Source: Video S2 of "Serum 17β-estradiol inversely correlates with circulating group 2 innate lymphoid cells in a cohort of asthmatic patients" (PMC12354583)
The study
The authors compare control (CTL) human neutrophil-like HL60 cells with plcg2kd cells (knockdown of PLCG2, phospholipase C gamma 2), following their signalling and migration in response to chemoattractants such as fMLP.

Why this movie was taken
It is one of three calcium movies, each at a different fMLP dose; this one should be 1 nM, added at the beginning. Top row CTL, bottom row plcg2kd. Cells were loaded with Fluo-4 (green, brighter when calcium rises) 30 min beforehand. Each row has two fluorescence panels, a grey transmitted-light panel and a merge; green is the second panel on top and the first below. Red is not explained for this movie; in related movies it is a dye mixed with the fMLP. 31 frames; the lower clock runs 0 to 60 s (about 2 s per frame), the upper is in minutes. The top row is blank in the last frame. Printed scale bars 20 µm (the legend says 50).

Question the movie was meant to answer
Does calcium change after fMLP is added, and how do CTL and plcg2kd cells compare?

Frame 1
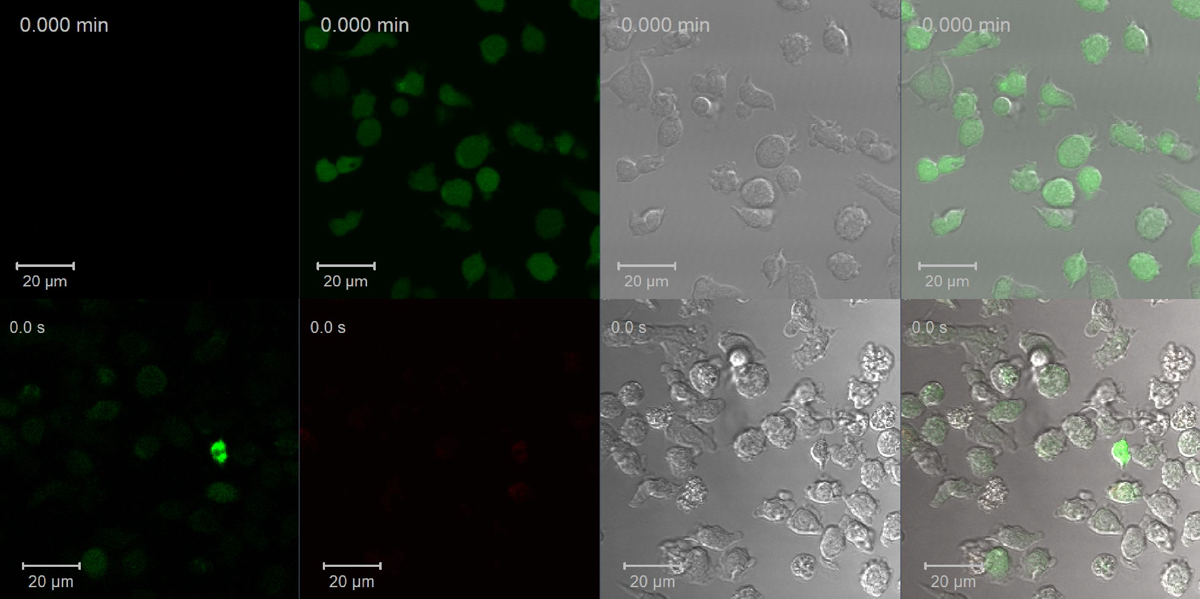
These neutrophil-like HL60 cells turn a chemoattractant signal into movement, with calcium as one of the messengers. In neutrophils, fMLP binds the Gi-coupled receptor FPR1, and the freed Gβγ activates phospholipase C; losing both PLCβ2 and PLCβ3 abolishes the fMLP calcium rise (PMC3827506). The enzyme cleaves PIP2 into diacylglycerol and IP3; IP3 opens channels on the ER, and store depletion then draws in calcium from outside, usually within seconds. PLCγ2 makes the same products but is classically recruited by tyrosine kinases and PIP3, so the knockdown asks how much it shapes the response at a weak dose. The same plcg2kd recording also appears as the knockdown row of the 10 nM companion movie, so whether these cells met 1 or 10 nM is uncertain.

At time zero, neither population shows a coordinated calcium response. CTL cells hold modest, fairly uniform Fluo-4 throughout their bodies, while most plcg2kd cells are dim. Fluo-4 is not ratiometric, so differences in loading or detection could explain that gap; each row is best judged against its own start. One small plcg2kd cell is already very bright, perhaps from spontaneous calcium elevation or damage. Both populations mix rounded cells with elongated or ruffled ones, so some are already polarised before any visible response. The dye signal is absent in CTL and barely detectable in plcg2kd, so it cannot yet tell us when fMLP arrives.

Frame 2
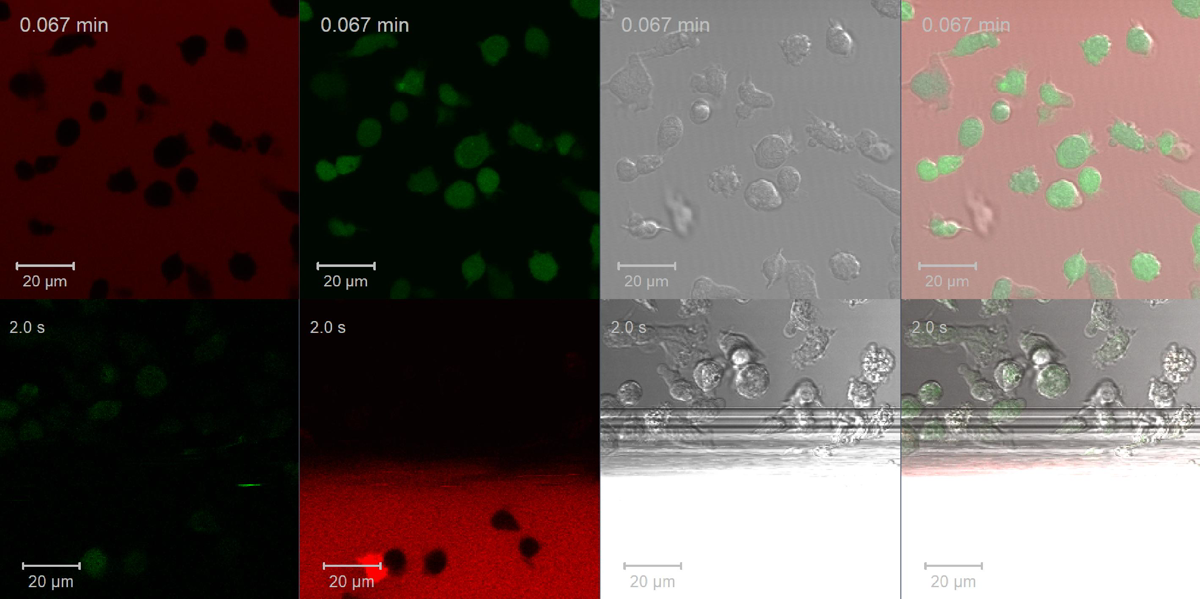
The stimulus has probably just reached both populations, but neither has yet mounted a clear calcium response. The red signal, likely the dye mixed with fMLP, now fills the medium around CTL cells almost evenly, so they probably meet a near-uniform dose rather than a steep gradient. Most cells stand out as dark silhouettes, because their intact membranes exclude the dye.

The plcg2kd scan appears to catch delivery midway: the medium is dye-free in the lines scanned first and strongly labelled in those scanned later. The saturated transmitted light there probably reflects disturbance by the addition, and the smeared trace near the earlier very bright cell suggests that it was being swept away, not that its calcium fell.

CTL Fluo-4 is at most slightly brighter and plcg2kd cells stay dim, as expected while receptor binding and IP3 production are just beginning. The clocks now read 4 s and 2 s, so the rows cannot be compared frame for frame.

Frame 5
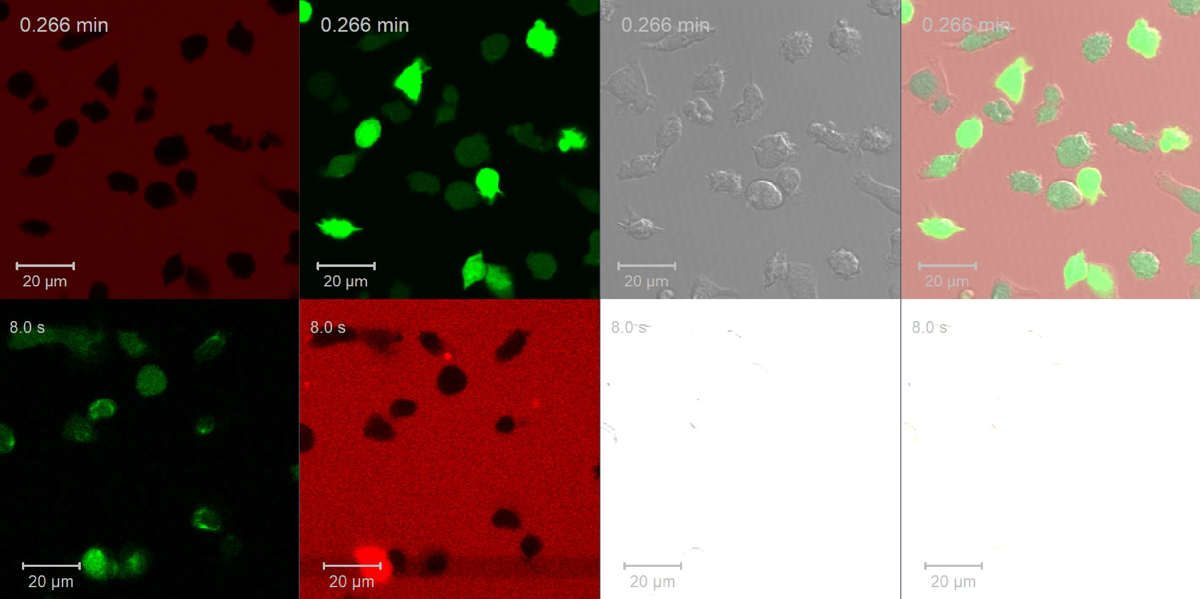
Calcium signalling is now under way in both populations, but with different timing. CTL cells respond one by one rather than as a sheet: three were brightly lit by about 8 s, eight by 12 s and nine by 16 s, while close neighbours stay near baseline. Nearly all early responders remain bright, so these are not brief flickers, and they still exclude the extracellular dye, arguing against membrane rupture. Near threshold receptor occupancy, calcium-sensitised IP3 receptors could release stores regeneratively once IP3 is sufficient, giving steep rises with variable delays. Differences in receptor number or differentiation could decide who responds.

The plcg2kd cells respond almost together. Most visible cells gain severalfold Fluo-4 over their own start between 2 and 4 s, and the large round cell keeps climbing to about four times its start by 8 s while its shape and dye-excluding silhouette hold. Cells already bathed in dye at 2 s, under the same saturated transmitted light, were still at their starting level, so the saturation itself did not brighten them. A focus shift may contribute in the rim-like and patchy cells, but calcium release clearly survives the knockdown. Absolute brightness cannot be compared between rows, and CTL peaks exceed the display range.

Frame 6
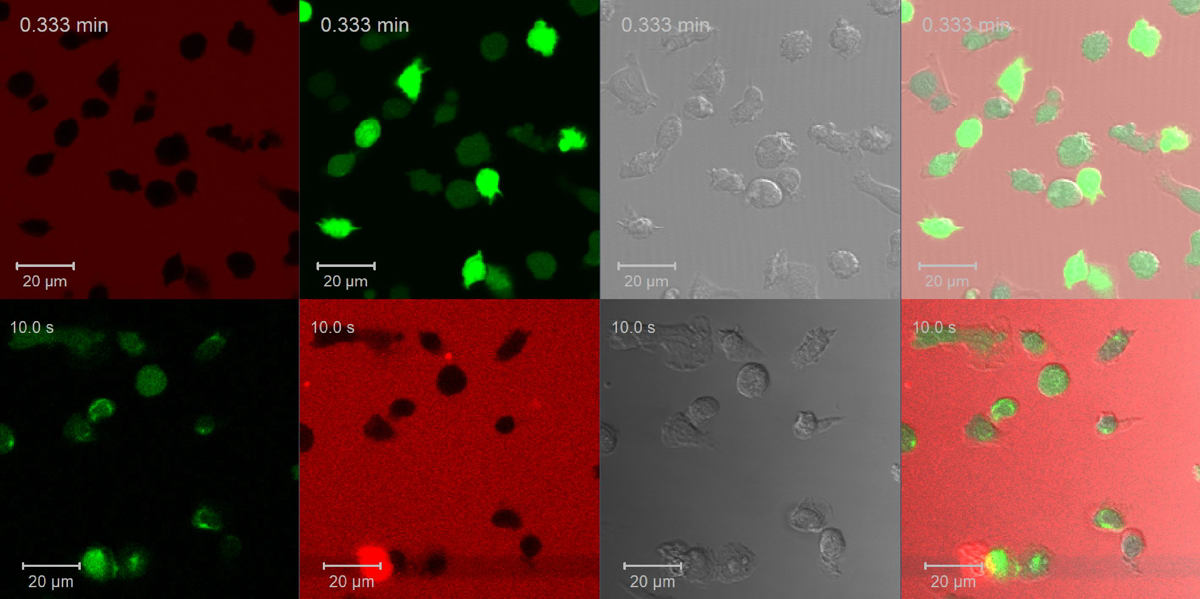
CTL cells are mostly holding calcium high, and no quiet neighbour joins between 16 and 20 s. The bright cells are not in step: one late starter is still rising, one of the rounder cells has begun to dim, and one early responder has already lost about a third of its Fluo-4. In those falling cells, SERCA and plasma-membrane pumps have probably begun to outpace store release and calcium entry. Most of the others exceed the display range, so an early decline in them could be hidden.

The plcg2kd cells show almost the same Fluo-4 level and pattern at 10 s as at 8 s, even though the transmitted view has just recovered, so their raised signal does not depend on the optical change behind that saturation. The round cell is now at its peak, about four times its start and bright throughout. Rounded, spread and tailed cells are all still attached, and most exclude the dye. The dye-filled body beside the brightest Fluo-4 cell is a separate, probably leaky neighbour. That bright cell excluded the dye at 2 s and brightened only afterwards, so it probably did respond, although the dye signal now overlapping it leaves slow leakage possible.

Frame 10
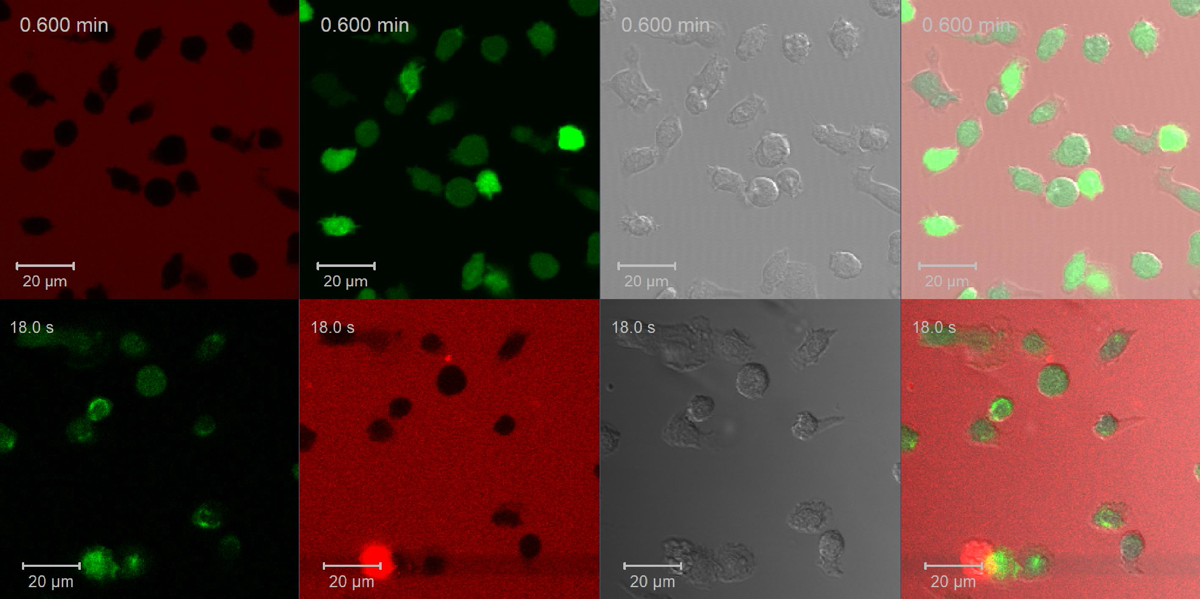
CTL cells are now clearing calcium, each on its own schedule. Between 20 and 36 s most of the bright responders fall back gradually, several almost to the level of their quiet neighbours. One cell stays near its peak, and another, dim at 20 s, brightens late, mostly between 32 and 36 s, so recruitment is not over. Because the dye around the cells stays nearly constant, the fall probably reflects receptor desensitisation and waning IP3 while SERCA and plasma-membrane pumps catch up, rather than loss of stimulus. Some responders also change outline as they decline, the lobed one becoming rounder, so cortical remodelling accompanies recovery.

The plcg2kd cells, only 8 s further on, have also begun to recover, unevenly. The large round cell loses about a third of its Fluo-4 while its outline and dye-excluding silhouette stay the same, so this is probably calcium clearance rather than a change of shape or focus. The tailed cell fades by a similar share, whereas the rim-bright cell persists. At 18 s on its own clock most CTL responders were still high, so the round knockdown cell gives no sign of slow recovery.

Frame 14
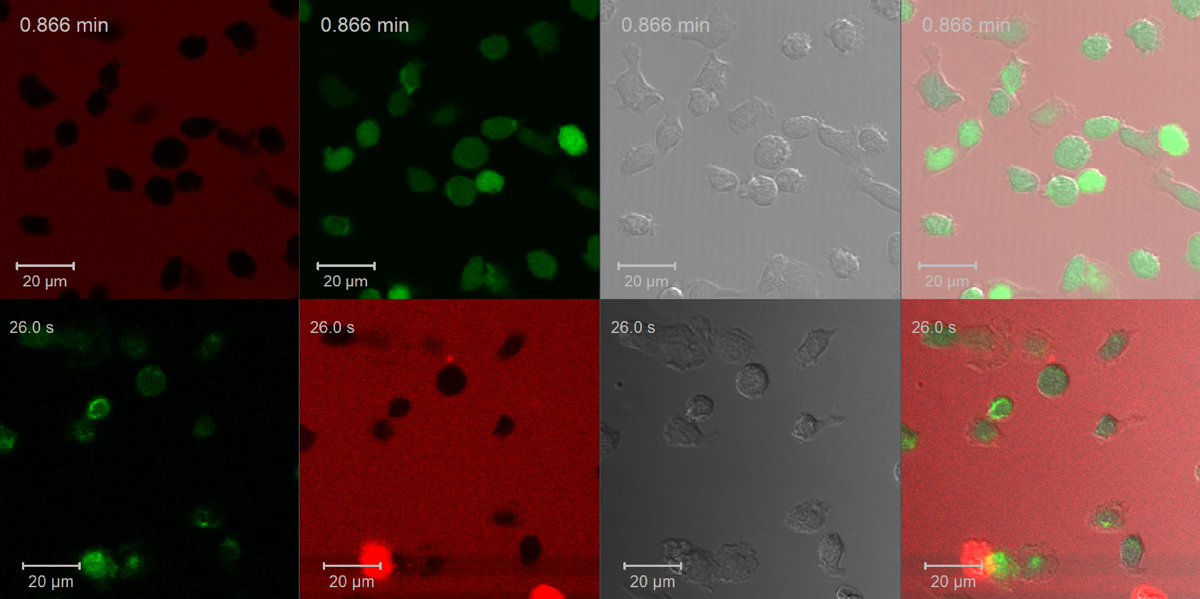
CTL cells continue to clear calcium from 36 to 52 s. Earlier responders approach their quiet neighbours' level, and even the brightest cell starts to dim, so pumping now probably exceeds release and entry in most cells. The spiky responder in the central cluster rounds as its Fluo-4 falls, again pairing recovery with cortical change. One cell at the field edge is newly bright at 52 s; its dye-excluding silhouette had been there since dye arrival, so it is a late responder rather than a cell carried in. An elongated cell travels roughly 30 µm in 16 s, far faster than HL60 crawling, so it is probably loosely attached and carried by flow, not chemotaxing.

The plcg2kd cells keep recovering from 18 to 26 s. The large round cell loses another third of its Fluo-4 with its silhouette still deep, which supports calcium clearance, while the rim-bright cell persists. One upper cell loses both Fluo-4 and its dye-excluding silhouette as its ruffled outline broadens, so flattening out of the optical section may explain its dimming. A small CTL cell does the same. Recovery rates therefore have to be read from cells whose silhouettes stay constant.

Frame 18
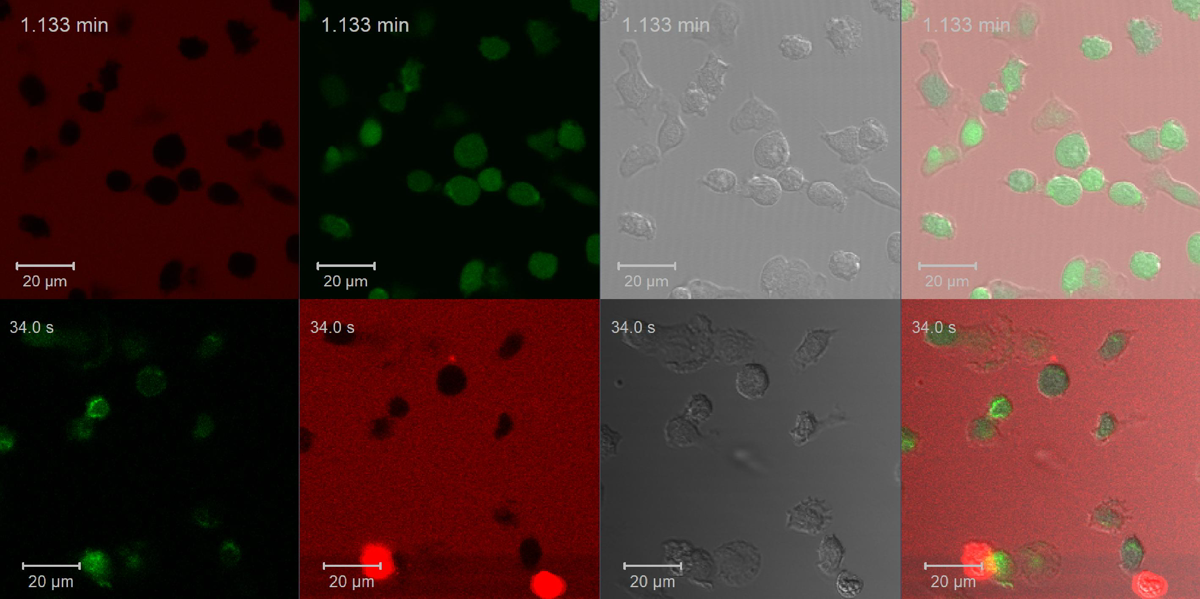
CTL cells are mostly returning toward resting calcium, but the response is still not over. Between 52 and 56 s the oval cell, which had spiked at 12 s and cleared by about 36 s, jumps to near-maximal Fluo-4 again, stays bright to 60 s, then falls substantially by 68 s. This is a second whole-cell spike about 44 s after the first, under a dye level that changes little, so the cell can refill its stores and fire again. The fast rise and slower fall fit regenerative IP3-receptor release followed by pumping. The bright edge cell also clears over this interval, so even late responders recover within tens of seconds. Several CTL cells spread into thin sheets while their dye-excluding silhouettes fade, so some Fluo-4 loss reflects flattening, probably actin-driven.

The plcg2kd cells show no second spike from 26 to 34 s. The round cell comes back close to its starting Fluo-4 with its silhouette unchanged, completing a transient of about 30 s. Others drift down partly because they ruffle or spread, and the tailed cell becomes more compact. The rim-bright cell remains the clearest holdout. A dye-filled cell entering the field has almost no Fluo-4, consistent with a ruptured membrane.

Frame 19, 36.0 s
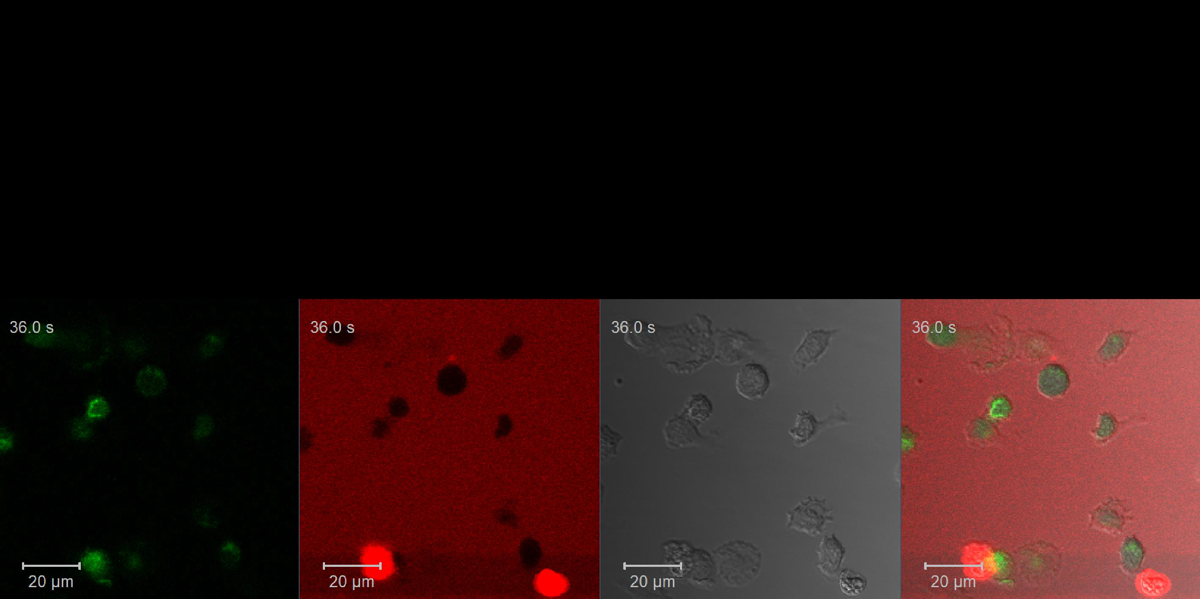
The plcg2kd cells barely change in these 2 s. The round cell sits near its starting Fluo-4, the rim-bright cell persists, and the ruffled and tailed cells keep their shapes. The two dye-filled cells remain permeable, with little Fluo-4 clearly their own. Calcium release and removal are probably near balance, with no new regenerative spike.

The CTL row is blank because its recording has apparently ended, after 68 s on its own clock, so this is not a calcium fall. Matching elapsed times is now the fairer test. At 36 s CTL was in mid-recovery: several responders were near baseline, others still well above it, and one had just fired late. By 36 s plcg2kd has gone through one early, nearly synchronous rise, severalfold over a dim start, and its most reliable cell has recovered. That does not show weaker IP3-driven release, because the CTL peaks exceed the display range and the two rows start from different levels. The visible difference is in timing: staggered in CTL, together in plcg2kd. A higher dose could produce that too, and the dose of this recording is uncertain. The remaining seconds can test for late spikes.

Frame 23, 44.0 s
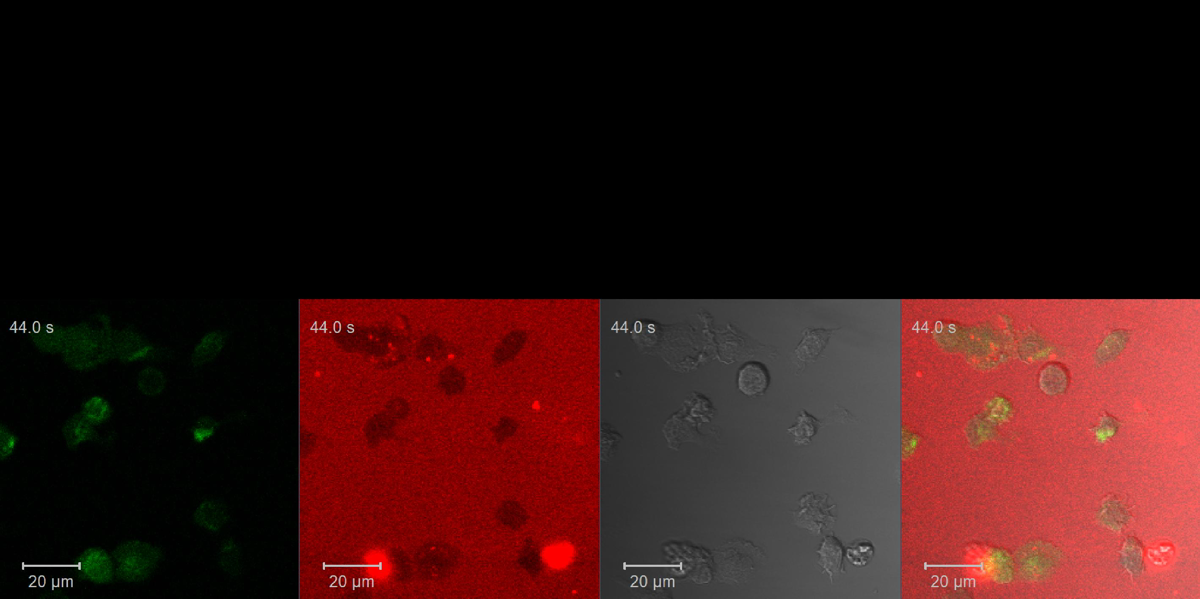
The plcg2kd cells show no coordinated new calcium wave; most of their Fluo-4 change probably comes from the optical section dropping toward the coverslip. The ruffled upper cells and spread lower cell regain both Fluo-4 and dye-excluding silhouettes, while the tall round cell loses both as its base comes into the section. Dye entering every cell would not restore the spread cells' silhouettes. This supports flattening as the cause of the upper cell's earlier loss, whereas the round cell kept a deep silhouette until about 38 s, so its earlier decline still reads as clearance. The dye signal of the medium also climbs by about 40% between 40 and 44 s; a fresh pulse of stimulus cannot be excluded, but no cell-wide Fluo-4 rise follows in the round cell. The new dye-bright specks lie on bare glass as well as over cells, so uptake cannot be inferred.

The tailed cell is the exception worth watching: its tail thins to fine strands left on the glass, like retraction fibres, and the body becomes compact while Fluo-4 intensifies in one patch at its edge. Local calcium could aid myosin contraction and detachment, but the patch may simply be cytoplasm newly in focus.

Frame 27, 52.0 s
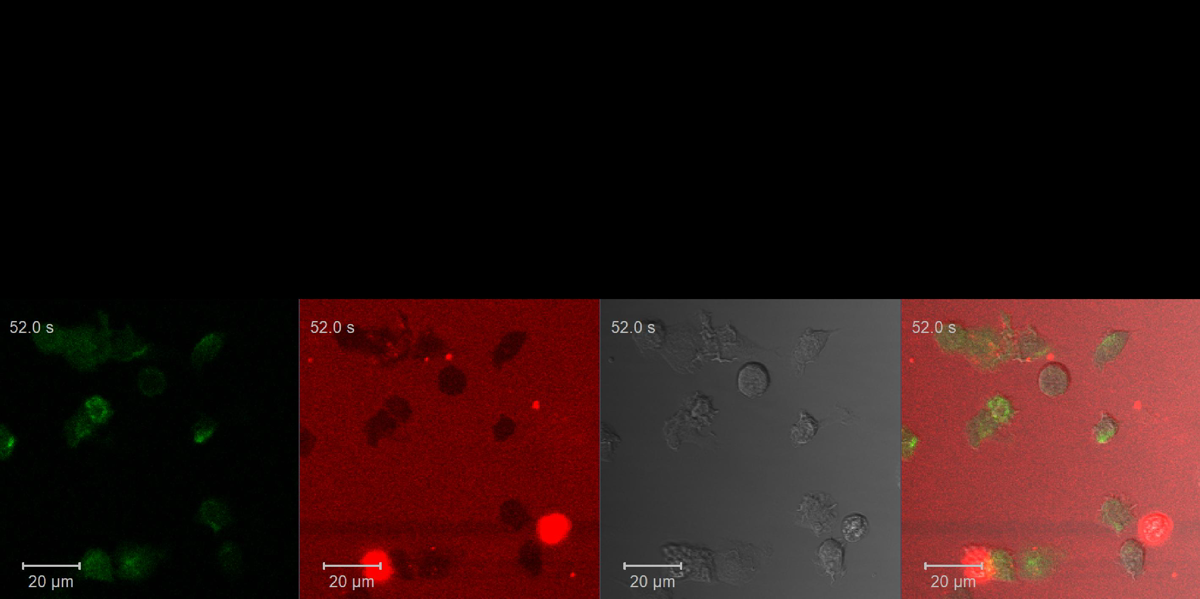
The plcg2kd cells stay calcium-quiet from 44 to 52 s, with no cell producing a fast, cell-wide Fluo-4 rise. The round cell is informative: its dye-excluding silhouette deepens slightly, so a little more of its body is in the section, yet its Fluo-4 stays faint, no higher than before the stimulus. The low spread cell and the ruffled upper cells largely keep their Fluo-4 and their silhouettes, so the section remains close to the coverslip, and the dye signal of the medium has fallen back. With focus steadier, the quiet is more convincing than it was during the shift.

The compacted, formerly tailed cell keeps its Fluo-4 patch on the same edge, but the patch narrows and dims without spreading through the cell. This could be a local calcium elevation that never triggers regenerative release, or unevenly placed dye-rich cytoplasm. The rim-bright cell remains steady. Fine spikes and ruffles persist on several cells, so the actin-rich cortex remains elaborate without a calcium spike.

One dye-filled cell shifts about 10 µm in 8 s; being permeable, it is probably drifting rather than crawling.

